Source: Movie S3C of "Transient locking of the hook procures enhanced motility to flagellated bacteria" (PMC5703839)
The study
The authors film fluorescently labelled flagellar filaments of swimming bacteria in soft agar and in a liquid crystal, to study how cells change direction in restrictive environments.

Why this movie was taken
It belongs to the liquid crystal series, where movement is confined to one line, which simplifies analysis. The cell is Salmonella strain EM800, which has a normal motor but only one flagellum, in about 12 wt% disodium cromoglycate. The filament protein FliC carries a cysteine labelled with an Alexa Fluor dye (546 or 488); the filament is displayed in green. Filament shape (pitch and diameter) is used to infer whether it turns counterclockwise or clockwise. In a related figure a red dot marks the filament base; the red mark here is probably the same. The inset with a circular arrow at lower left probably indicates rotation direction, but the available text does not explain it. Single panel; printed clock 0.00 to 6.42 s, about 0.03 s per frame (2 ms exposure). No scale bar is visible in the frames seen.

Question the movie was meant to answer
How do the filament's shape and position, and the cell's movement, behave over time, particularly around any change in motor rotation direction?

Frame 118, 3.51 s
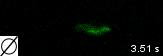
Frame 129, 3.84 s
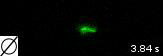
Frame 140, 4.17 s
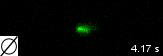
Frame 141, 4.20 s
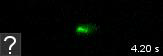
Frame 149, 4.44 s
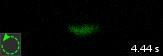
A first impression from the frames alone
Reversal may depend on the free tip being drawn past the body pole, not just on how long the arrest lasts. Seen: in the first arrest the tip is drawn in until, by about 3.84 s, it lies roughly at the edge of the body haze. It waits there to about 3.96 s and by 4.17 s is over the body. The filament then extends on the other side and travel reverses. In the second arrest the tip stops with a short stretch still protruding beyond the haze (5.67-5.85 s), springs back the same way, and travel keeps its direction. Inference: if the protruding piece is held by the liquid crystal, it would guide the filament back along its old line, and only complete withdrawal would let it come out on either side. This gives a geometric threshold, more specific than the summary's minimum duration, and makes filament length and base position determine how often a switch reverses the cell. Two events cannot separate threshold, duration and chance.

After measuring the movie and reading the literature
No tip-past-the-pole threshold shown for bacterial reversal
In one single-tailed bacterium that reversed after one stop but not after the next, the tail tip paused at about the same place relative to the cell end both times, so the film gives no support for a tip-position rule, and the source paper already offers another explanation for the two outcomes.

The tests that could settle this were not possible: the filament base is unmarked, body poles are visible only in this movie, and the full-turn movies could not be opened. The case rests on one cell with two arrests.

The movie follows a Salmonella cell with one fluorescent flagellum, held to a line by a liquid crystal. After the first stop the filament passes to the other side and the cell reverses; after the second it springs back and travel continues. The first reader proposed that reversal depends on the free tip being drawn past the old end of the body.

The sequence is real. In the first arrest the tip is drawn in by about 13 px, pauses in frames 127-135, and is then pulled over the body. In the second it is drawn in by about 7 px, pauses, and returns in about three frames. An edge-free measure shows the same pauses.

The proposed contrast at the pauses is not established. Against a body of 21-24 px, the light extends beyond the old pole by 1.0-1.8 px in the reversing arrest and 1.3-1.8 px in the returning one. Two other thresholds give 0.9 against 5.8 px and 1.9 against 2.6 px, in the reader's favour; the former rests on a compression-block edge. Durations overlap between five reversals and four returns across six movies.

The bend near the base shifts about 8 px in the reversal and 4 px in the return. That fits the source paper, in which the motor swings a stiffened hook and the filament returns if the motor switches back before the base turns 90 degrees. The paper counts 67 complete and 14 incomplete reversals among 146 switches and names this movie as showing both; Figures 3, 5 and 6 show the scheme and other examples. The bend contrast is one event against one, and a larger shift also accompanies any completed flip, so base angle is inferred, not shown.

The five other movies could not test the tip rule. Their four reversals draw the whole filament across and their three returns do not, as any flip of a fixed-length filament requires. The supplement's seven full turns end on the old side, but their tip positions were not seen.

The papers opened gave no tip threshold, and this movie gives no good reason to propose one. One stall of about 0.27 s within a reversal remains unexplained; the two other reversals tracked frame by frame show none. A labelled body and many events would be needed.

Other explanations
1. Tip-withdrawal threshold (the reader's), about 10%.
- For: the tip went deep over the body only in the reversing arrest; thresholds 80 and 180 give a larger protrusion in the returning arrest; in S2A and S2C the tip is about level with the base when the CW label begins.
- Against: equal pause positions at thresholds 100-150. Complete withdrawal is part of any completed flip, so cause and consequence cannot be told apart. The supplement's 7 full 360-degree turns ended on the original side; tip position in those was not seen.

2. Arrest-duration threshold, about 5%.
- Against: no-rotation labels overlap. The 5 reversals last 23, 13, 11, 5 and 20 frames (S3C, S2A, S2B twice, S2C) and the 4 returns last 20, 15, 15 and 8 frames (S3C, S3A, S3B, S2C); a check and the S3C labels.

3. Compression or projection making the arrests look more different than they are, about 10%, and able to act together with the best explanation.
- For: block edges at x = 80 and 96; two-dimensional view.
- Against: the outcomes and pauses survive an edge-free measure.

Chance timing of the switch back is not a separate rival; it is the likely cause within the best explanation.

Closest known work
PMC5703839 (source, opened) is nearest: same two outcomes, same movie named, and a geometric threshold, but at the filament base (90 degrees) and not the free tip. Left as new: only the unsupported tip threshold and one pause within a reversal.

PMC7326100 (opened, keyword passages): E. coli reversal with filaments rolling from tail to head in jammed cells, without a motor switch; no tip threshold in the passages read.

PMC11853445 (review, opened, keyword passages): push-to-wrap transitions of polar flagella; no return-or-reverse threshold in the passages read.

PMC9198570 (abstract only): single stopping flagellum, different motor.

PMC7522084 (abstract only): forward-backward swimming of E. coli.

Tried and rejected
- Bright-edge tip tracking at four thresholds and pole estimation at five: no contrast at 100-150, a contrast favouring the reader at 80 and a slight one at 180.
- Percentile extents of the light: pauses survive.
- Frame-freeze check: none.
- Looking in S2A and S2C for a reversal committed with the tip past the old pole: body invisible, arms about equal when the CW label begins, so undecided.
- Base angle in S3C: not measurable at this resolution.
- S7A and S7B: not openable within the limit.

